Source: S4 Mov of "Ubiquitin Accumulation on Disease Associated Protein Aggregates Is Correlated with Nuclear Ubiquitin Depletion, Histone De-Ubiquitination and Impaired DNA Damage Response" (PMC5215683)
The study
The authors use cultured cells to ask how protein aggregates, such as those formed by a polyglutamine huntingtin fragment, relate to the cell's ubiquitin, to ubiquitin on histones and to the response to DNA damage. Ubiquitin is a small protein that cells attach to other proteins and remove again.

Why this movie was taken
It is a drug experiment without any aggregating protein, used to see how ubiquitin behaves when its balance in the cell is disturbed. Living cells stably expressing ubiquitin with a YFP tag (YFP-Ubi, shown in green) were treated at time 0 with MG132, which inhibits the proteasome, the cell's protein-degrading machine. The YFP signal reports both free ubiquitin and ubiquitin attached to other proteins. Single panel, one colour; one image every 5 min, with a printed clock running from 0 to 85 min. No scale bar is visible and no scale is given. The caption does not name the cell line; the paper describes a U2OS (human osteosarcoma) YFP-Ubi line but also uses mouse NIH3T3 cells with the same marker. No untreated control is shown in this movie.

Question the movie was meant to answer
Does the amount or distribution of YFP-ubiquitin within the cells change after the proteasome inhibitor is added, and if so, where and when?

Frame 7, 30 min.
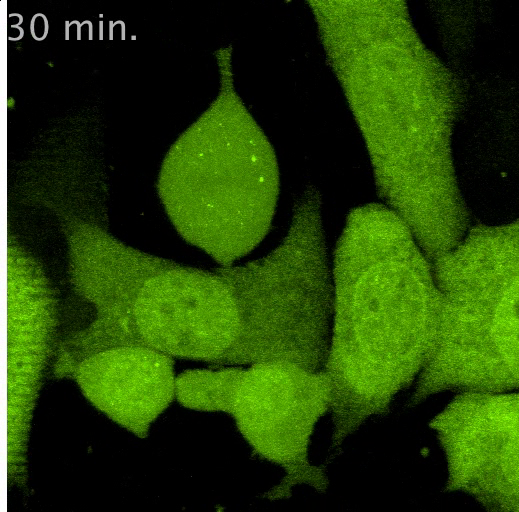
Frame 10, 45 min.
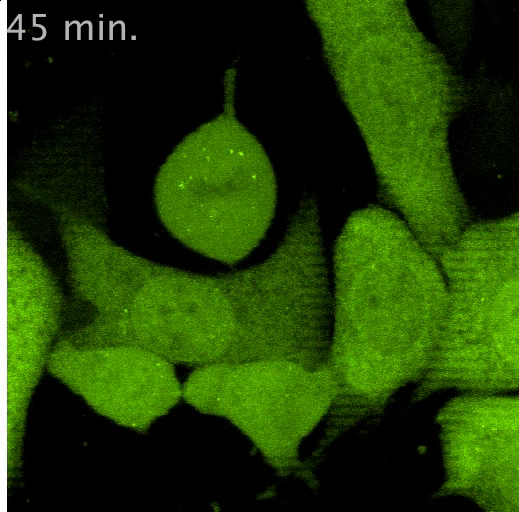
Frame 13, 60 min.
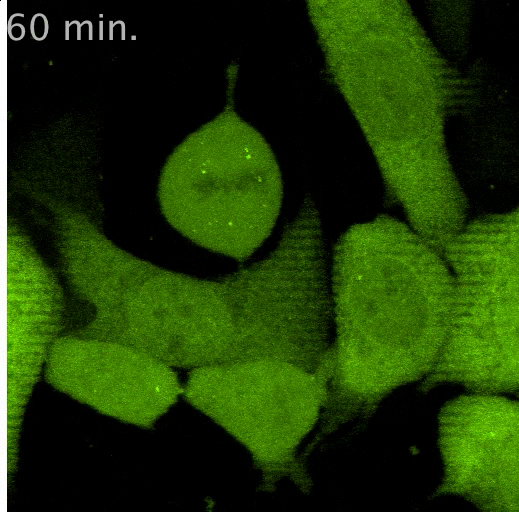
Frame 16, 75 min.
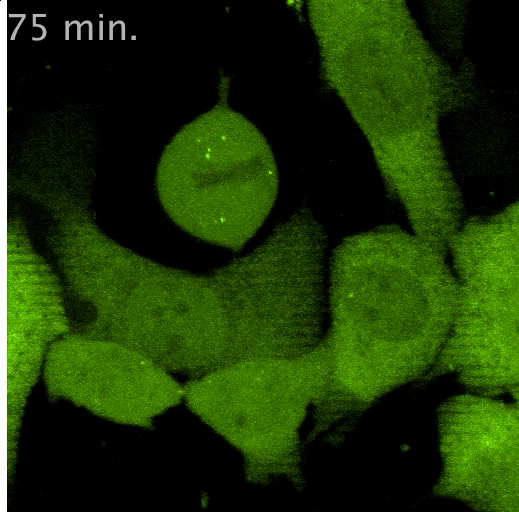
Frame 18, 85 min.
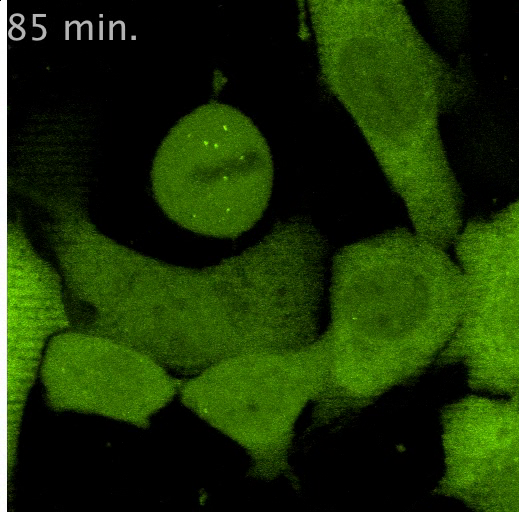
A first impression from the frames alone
Interphase nuclei end up poorer in ubiquitin than their cytoplasm, about as depleted as compact chromosomes. Loss of histone ubiquitin alone should leave free YFP-ubiquitin roughly even across the nuclear envelope. Instead the upper nucleus falls to about 0.72 of nearby cytoplasm, similar to the mitotic plate at about three quarters, although interphase chromatin is far less compact. This suggests that the free nuclear pool is also drained, probably captured on cytoplasmic conjugates too large to re-enter. Cell thickness or the plane of focus could contribute.

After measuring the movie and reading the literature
Some nuclei become paler than cytoplasm under MG132
After the proteasome is blocked, tagged ubiquitin fades from the nuclei faster than from the cytoplasm, and in two of five measurable non-dividing cells the nucleus ends dimmer than its surroundings, which fits a known shift of ubiquitin plus ordinary exclusion from chromatin-filled space.

Ubiquitin is shared between free molecules, histones and proteins marked for destruction. When the proteasome stops, marked proteins accumulate and compete for a limited supply. The first reader saw two nuclei end paler than their cytoplasm and proposed that the free nuclear pool was drained. The tests that could establish a cause (a volume reference, non-conjugating ubiquitin under MG132, mobility measurements, an untreated field) are absent, so mechanism is inference throughout.

The paling is seen, in 2 of 5 measurable interphase nuclei. Against pole cytoplasm the upper nucleus falls from 1.44 to 0.72 and the side nucleus from 1.41 to 0.77; a nearer ring gives 0.79 and 0.83. The step at the outline reverses. Three nuclei speak against a general rule: the central cell ends at 1.11-1.15, the daughters at 0.98-1.03; a sixth, cut by the border, is about even. Nuclei still lose more signal than cytoplasm in 3 of 3 cells compared, keeping 0.39-0.40 against 0.68-0.79. The single mitotic plate falls to 0.65, below both nuclei. Black is clipped, so each deficit is an upper bound.

Untreated movies set the baseline. Conjugatable ubiquitin is nuclear-bright in 3 of 3 nuclei measured, although the S1 ratio also declines, 1.64 to 1.38. Non-conjugating ubiquitin is excluded from its plate (0.74-0.75) and one daughter nucleus (0.80-0.83), with flat cells near even. Exclusion alone could therefore produce much, perhaps all, of the deficit (about 25%).

The best explanation remains loss from histones, build-up of large conjugates in the cytoplasm, and volume exclusion together (about 60%). It does not require a drained free pool: free ubiquitin may be level across the pores while conjugates brighten only the cytoplasm. Total YFP cannot decide. Why the daughters stay even is unexplained.

The source cites the movie for loss of nuclear and histone ubiquitin and gives no ratio in the passages read; Fig 1, S2 Fig and S3 Fig do not show MG132. A 2006 review already states that proteasome inhibition moves ubiquitin from nucleus to cytosol with histone deubiquitylation, and that conjugates do not pass the pore (PMC1613237). The primary paper could not be opened. What is left is the size of the final ratio in two cells, without a reference. Interest is low.

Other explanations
1. Volume exclusion alone after histone ubiquitin is lost, about 25%. For: ring values 0.79 and 0.83 lie at the ΔG daughter value 0.80-0.83, and correcting clipped black would raise the pole values 0.72/0.77 into the same range. Against: ΔG flat interphase cells are near even (spot ratios 0.84-1.17), and it is one early daughter nucleus.
2. Thickness, focus or plane differences as main cause, about 8%. For: final ratio differs among cells with the same nuclear loss (0.39-0.40). Against: thin cytoplasm would raise the ratio, not invert it; edges stay sharp. Focus itself was not measured.
3. Bleaching or display, about 2%. For: field mean 84 to 51, clipped black. Against: neither inverts a ratio.
4. Specific drainage of the free nuclear pool or active export, about 5%. Compatible with the pixels but untested.

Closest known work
Nearest opened: PMC1613237, 2006 review. Same: after proteasome inhibition ubiquitin redistributes from nucleus to cytosol with histone deubiquitylation; pore excludes conjugates; small free pool. Left as new: only the size of the final ratio (0.72-0.83 in 2 of 5 nuclei) and the side-by-side mitotic plate.
PMC5215683 (source, opened): same movie, described as nuclear loss only.
PMC2063784, tried from memory as the primary 2006 paper, is not in the open collection; it may already show inversion.
PMC9890234 (opened by keyword) and PMC4544378 (opened by keyword): nothing matching in passages returned. PMC3657404: not opened, abstract opening only; MG132 and histone ubiquitination.

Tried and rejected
A general rule that MG132 inverts nuclei: rejected, 2 of 5. Thickness as the cause of inversion: works in the opposite direction for thin cytoplasm, but focus was not tested. Bleaching or saturation: cannot invert a ratio; under 1% saturated pixels in measured nuclei. Nuclei and plate equally depleted: plate is lower at the end. Upper-cell sector profile: faulty geometry, replaced by strips. Daughter percentiles in a check included neighbours and were replaced by spots in a check. Searches 18, 19, 21, 22, 28, 29, 32, 33 yielded one directly useful paper.

